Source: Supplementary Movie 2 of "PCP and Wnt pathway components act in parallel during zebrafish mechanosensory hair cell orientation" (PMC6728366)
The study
The authors use zebrafish larvae to test what planar cell polarity (PCP) genes and Wnt pathway genes do in orienting the mechanosensory hair cells of neuromasts, the small sensory organs of the lateral line in the skin. They compare wild type with mutants.

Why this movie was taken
It is the wild-type reference for matching movies of mutants. A living, anaesthetised larva, 3 days post fertilization at the start, carries Tg(myo6b:β-Actin-GFP), which labels hair cells with GFP-tagged actin (shown in grey). The view is top down onto one neuromast; the actin-rich cuticular plates at the hair cell apices show orientation. In the paper, a hair cell's polarity axis is set by the position of its kinocilium, which is tubulin-based rather than actin-rich. Confocal imaging, one frame every 30 min, printed clock 0 to 840 min. Scale bar 5 µm. The movie legend does not say which primordium the neuromast came from; the related figure panels suggest primII.

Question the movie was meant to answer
How are hair cells oriented relative to one another in a wild-type neuromast, and does this change over time?

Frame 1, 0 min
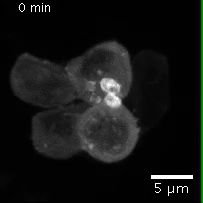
A neuromast detects water flow with hair cells held among supporting cells. Each hair cell narrows to an apex where a dense actin mesh, the cuticular plate, anchors the stereocilia. The kinocilium sits at one edge, its basal body in an actin-poor gap, and deflection toward it excites the cell. In other work, a progenitor divides into two sister hair cells that adopt opposite polarities, one of them expressing Emx2 (PMC5388538), so the organ senses both directions along one axis. PCP proteins help align that axis across the organ. The movie asks whether wild-type pairs hold this arrangement or reach it by reorienting.

At the start, two strongly labelled hair cells have their β-actin-GFP-rich plates almost touching, while their rounded bodies extend to opposite sides. Each plate has an actin-poor spot on the half nearer its partner, fainter in the lower cell and skewed there toward the weaker apices, so the pair probably already point toward each other. The kinocilium is unlabelled, making this reading provisional, and their sister relationship is a guess. Beside them are two weaker apical actin patches whose cells are probably younger, with plates still building. On the mature pair's other flank lies a body with barely any reporter. In other work this reporter first appears in the progenitor (PMC7806267), so it may be a progenitor or a newly divided pair, although focal depth could also dim it.

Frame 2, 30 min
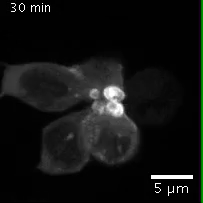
The two mature hair cells keep their polarity, while the weaker pair appears to be organizing its apical actin. Both strongly labelled plates still have their actin-poor spots on the side facing the partner, and the lower cell's is now clearer, though still skewed toward the weaker pair. The cells therefore point roughly toward each other. Stable spots over 30 min fit basal bodies already held at the plate edge, although the kinocilium remains unseen.

Beside them, one weak patch has become a small actin ring around a darker, roughly central spot, and its neighbour's separate clumps have become a broader, uneven patch. The two cells on that side taper toward these patches, so they are probably a younger pair building cuticular plates from crosslinked actin. In other hair cells the kinocilium starts near the centre and then moves outward, so the ring may precede polarization. The cell bodies also look different, so a shifted focal plane could sharpen the patches too.

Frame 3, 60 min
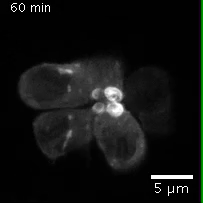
The younger pair now has a distinct cuticular plate in each cell, and one may be starting to polarize. The patchy actin of the lower young cell has resolved into a compact ring around a dimmer centre, much as its neighbour looked 30 min ago. That neighbour's ring is now a crescent, with actin dense on the side away from the mature cells and weak on the side facing them. Its basal body may be moving off centre and excluding actin there. If so, this cell's axis does not yet match the mature pair's, but one frame cannot separate that from a tilted apex.

The mature upper plate keeps its actin-poor spot facing its partner; the partner's is fainter but remains on the facing side, so neither has visibly reoriented.

The young cells' bodies now lie side by side, with bright actin streaks beside their nuclei. Supporting cells may be shifting them, although a changed focal plane could contribute.

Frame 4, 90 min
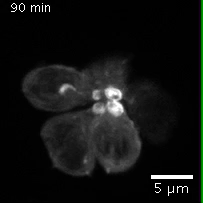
The younger hair cells keep off-centre actin, so they are probably polarizing, but not yet along one shared axis. The upper one's cuticular plate is still a crescent, now more compact, with its opening toward the mature cells. Its persistence makes a momentary tilt of the apex less likely and fits a basal body holding one side clear of actin, roughly at right angles to the mature pair's axis. In the lower one, the dim centre now sits nearer its young neighbour as actin thickens on the opposite side. If this marks its basal body, this cell is starting closer to the mature axis.

The mature pair has not reoriented: both actin-poor spots still face the partner, and the lower cell's is clearer again, so its earlier fading was probably focal.

The lower young cell's body now lies against the lower mature cell while its apex stays put, so body position need not follow plate polarity. The actin streak beside the upper young nucleus now appears as a hook, through remodelling or a different optical section.

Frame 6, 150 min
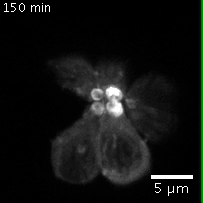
The young hair cells are still refining their apical actin, and neither has a settled axis. In the upper one, the crescent stays patchy through most of the interval, then becomes a wider, almost closed ring whose dim centre lies diagonally, about midway between facing its partner and facing the mature cells. This weakens my earlier reading of a basal body fixed at right angles to the mature axis; the crescent may have been an unfinished or tilted plate. The lower young plate keeps its dim spot toward its neighbour.

The mature pair still point at each other. The upper plate's gap is now a notch facing the partner, and a short actin signal spans the two gaps, perhaps hair-bundle actin.

On the mature pair's other flank, the barely labelled body seen at the start is resolving into two. Its reporter has brightened, and by 150 min a seam divides it, running toward a brighter apical actin patch beside the mature plates. They are probably newly born sisters starting apical actin assembly, although no mitotic figure is visible.

The upper young body swings around its apex toward the upper mature cell, losing its actin hook and part of its outline from the section, so bodies move beneath anchored apices.

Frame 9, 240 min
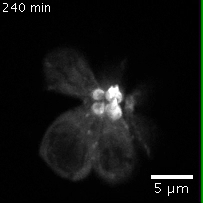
A third pair of hair cells is separating, while the young pair's actin-poor areas begin to converge on the mature pair's axis. On the mature pair's other flank, the two joined bodies part by 210 min: a cleft opens between them, leaving one on each side of the shared apical patch, along the same axis as the older pairs. That patch has broadened and elongated, probably because it contains both new apices. The two bodies therefore lie along the organ's axis before either plate can be resolved.

The upper young plate has changed from a near-closed ring to a denser cap, with its dim area still diagonal, toward both the mature cells and its young neighbour. The lower one goes through a patchy phase, then re-forms a compact ring that is thickest away from that neighbour. If these areas mark basal bodies, the lower cell is nearer the axis than the upper, but a tilted apex could look similar.

The mature plates still face each other, while tapered actin projections, probably stereocilia, have become more prominent. Both bundles lean the same way despite the opposed plates, so their lean probably reflects tilt or bending rather than polarity.

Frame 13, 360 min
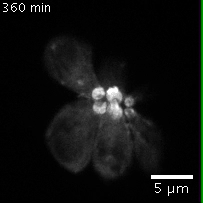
The younger hair cells now come close to opposed polarity on the mature pair's axis, while the third pair resolves its two plates. In the upper young cell the actin-poor area has moved from its diagonal position, about 55° off the partner direction at 240 min, to roughly 25° off at 330–360 min. In the lower one the ring has opened into a U facing back. Both changes build up over successive frames, making passing tilt less likely. The basal bodies have probably moved toward opposing edges, so this pair seems to refine its axis while its plates fill in, rather than starting aligned.

Across the mature pair, the elongated patch has resolved into two small apices: the upper forms an arc around a dim centre at 300 min, the lower closes into a ring at 330 min, and both show dim centres by 360 min. These recall the younger pair's early stage, probably with basal bodies still near central. The two apices already sit along the shared axis, like their bodies, suggesting that cell placement precedes plate polarity.

The mature plates have not reoriented.

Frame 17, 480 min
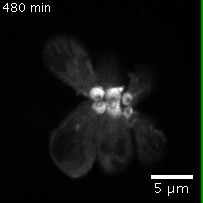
The third pair is enlarging its cuticular plates and its upper cell has begun to polarize, while the younger pair keeps its opposed polarity. Both small actin rings have widened. The upper dim centre is near the middle until about 420 min, then sits slightly off centre at 450 and 480 min, diagonally toward the partner and away from the mature cells; the lower remains roughly central. The upper basal body has therefore probably started outward while the lower has not. The two bodies that parted earlier remain on opposite sides of these apices, as expected for two separate hair cells.

In the younger pair, the upper plate has grown denser around a gap on the side facing its partner. That gap is skewed toward the mature cells by about 30–40° for part of the interval and by about 25° at its end. The lower keeps its facing notch, where a short actin streak has appeared, possibly early bundle actin. Opposition is thus maintained, but the exact angle is still being adjusted or varies with tilt.

The upper mature cell's bundle actin has swung progressively toward the third pair without its plate visibly reorienting, so the tip's lean remains a poor guide to polarity.

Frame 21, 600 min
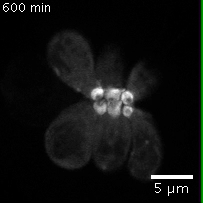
A fourth pair is emerging while the third polarizes one cell at a time. Beyond the younger pair, a very faint rounded body appears by about 510 min, probably as myo6b-driven reporter switches on. At 540 min a brighter boundary crosses it, roughly parallel to the hair-cell axis; at 570–600 min the boundary lies roughly at right angles to that axis. These are probably two newly born cells turning about each other. In other work, sisters rock and often swap places after the progenitor divides (PMC7806267). The division itself is not visible, and overlap in depth could also change the boundary.

In the third pair's upper cell, the cuticular plate has grown from about 1.3 to 1.5 µm and gained actin, most densely on the side away from its partner. Its dim centre stays off centre toward the partner, still skewed away from the mature cells. The basal body has probably left the centre. The lower cell has a smaller, more even ring with a nearly central dim spot, so polarization need not be synchronous within a pair.

The younger pair keeps facing gaps, with short actin streaks, possibly nascent stereocilia, in the lower one. The mature plates hold their opposition. The upper mature cell's bundle tip has shrunk, probably by bending or leaving focus.

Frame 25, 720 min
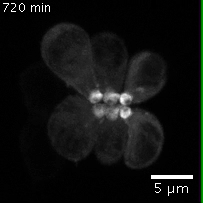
The fourth pair lines up with the others as the third pair's lagging cell polarizes. Beyond the younger pair, the boundary across the faint body tilts at 630 min, is lost at 660 min when one outline dominates, and by 690 min is a clear line at right angles to the hair-cell axis. At 720 min two bodies lie one beyond the other along that axis, behind the upper and lower young cells. They are probably newborn sisters finishing a rearrangement; which cell ended where cannot be followed at this frame interval, and no apical actin marks them yet.

In the third pair, the lower cuticular plate brightens, then becomes teardrop-shaped as its dim centre shifts toward the partner from about 660 min. It ends compact, with actin densest on the far side and a small dim spot near the facing edge. The basal body has probably left the centre. The upper cell's dim spot stays on the partner side but is still diagonal, away from the mature cells. A thin actin strand trails from the lower plate mid-interval and then fades; it may be a cable in the cell's neck or a transient bundle.

The older pairs show no lasting reorientation. The lower young plate's notch stays clear until it blurs at the end, probably through focus.

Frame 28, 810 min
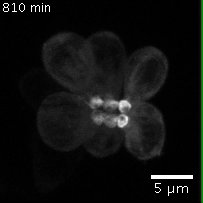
The third pair now holds opposed polarity on the shared axis, although its upper cell is not yet squarely aligned. In that cell, the actin-poor area stays on the partner side, about 30° off toward the outer flank and nearer 20° at 810 min, a change within frame-to-frame scatter; actin remains dense on the far side. The lower cell's small dim spot opens into a clear hole beside the facing edge, with a thinner rim there. The basal bodies are probably near opposing edges. This pair therefore faces each other, but has not clearly repeated the younger pair's turn from a diagonal start.

The faint fourth pair moves apart along the same axis, one body behind the upper young cell and one sliding behind the lower. No plate is visible, so placement along the axis again precedes apical actin rings.

The mature plates do not reorient. The lower young plate's facing gap reappears, supporting a focal cause for its earlier blur.

A dark strip now separates the two rows of older apices. Their densest actin is no farther apart than before, so the rows have not spread; the facing edges have probably dimmed or left focus. Bodies shift and change outline beneath the clustered apices without carrying plate polarity with them.

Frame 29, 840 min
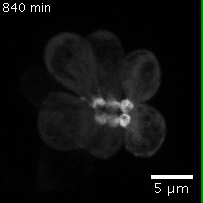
All three hair-cell pairs with visible plates end with opposed polarity along roughly one axis. In the third pair, the lower plate keeps its actin-poor hole beside the facing edge, and actin on the far side is thicker, consistent with a basal body now held there. The upper plate has become mottled and its gap smaller, though still on the partner side and skewed about 20° toward the outer flank. Actin may be filling in around the basal body, but a change in tilt or focus could do the same in one frame.

The upper young plate sharpens into an arch open toward its partner, while the partner's notch blurs again, probably through focus. The softly focused mature plates show no reorientation. The two faint bodies of the fourth pair remain on opposite sides of the lower young cell, without plates, and the dark strip between rows persists.

Over 14 hours, this wild-type neuromast therefore kept established opposition stable, added pairs whose bodies lined up along the axis before their plates formed, and polarized those plates as they grew. The unlabelled kinocilia and uncaptured divisions leave exact axes and sister relationships inferred.

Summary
A neuromast senses flow in two directions because hair cells of opposite polarity share an axis. In other work, sisters take opposite polarities through Emx2 (PMC5388538), and PCP proteins help align the axis. Here β-actin-GFP shows cuticular plates, whose actin-poor gaps probably mark the basal bodies.

At 0–30 min, one mature pair already faces each other, beside two faint apical patches. That second pair forms rings and crescents by 60–90 min, passes through diagonal stages, and is nearly opposed by 330–360 min. A third pair begins as one barely labelled body on the mature pair's other flank. It divides visually into two bodies by 150–210 min, along the shared axis, and forms two small rings by 360 min. Its upper cell's gap is off centre from about 450 min, its lower cell's from about 660–690 min, and both face each other by 810 min. A fourth, very faint pair appears beyond the second from about 510 min. The boundary between its cells turns from parallel to perpendicular to the axis, and the bodies separate along the axis by 720 min.

The mature plates show no visible rotation, although their gaps are hard to read late. Cell bodies shift beneath clustered apices throughout.

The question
The movie answers partly. Hair cells sit in pairs whose actin-poor gaps face each other, and all three pairs with plates lie roughly along one axis. The mature pair shows this at 0–150 min, the younger pair from 360 min, and the third pair at 810 min. Established polarity appears stable, while new cells change. The upper young gap starts about 70–100° off the partner direction (60–120 min), is about 25° off by 330–360 min and stays within about 40° until at least 660 min. The third pair's upper gap remains about 20–35° off to the end. In the matching wnt11f1 mutant movie, by contrast, neighbouring pairs lie along visibly different axes; each movie is one organ.

Kinocilia are unlabelled, focus and tilt vary, and the moments of division were not captured. Sister relationships and exact angles are therefore inferred, and soft focus at 840 min weakens the final check on the mature pair.

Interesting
New pairs line up as bodies before they polarize. The third pair's bodies part along the axis about two hours before rings resolve, and the fourth pair's boundary appears to turn by about a right angle before its bodies separate along the axis. This resembles the rocking and rolling of sisters reported elsewhere (PMC7806267). Confidence is moderate for the alignment, low to moderate for the turn, because the signal is very faint and frames are 30 min apart. Image membranes every few minutes, with an Emx2 reporter, in wild type and PCP mutants.

Both newly forming upper cells first skew their gaps the same way along the row, toward the mature cells in one pair and away in the other. A tissue-wide bias could precede the final axis, rather than attraction to neighbours; organ tilt could mimic it. Confidence is low to moderate. Label basal bodies and measure angles in many neuromasts and PCP mutants.

In the third pair, the upper cell's gap moves off centre about three hours before its partner's. One sister identity might polarize earlier. Confidence is moderate for this lag, low for a general rule. Combine an Emx2 reporter with basal-body tracking, then repeat without Emx2.

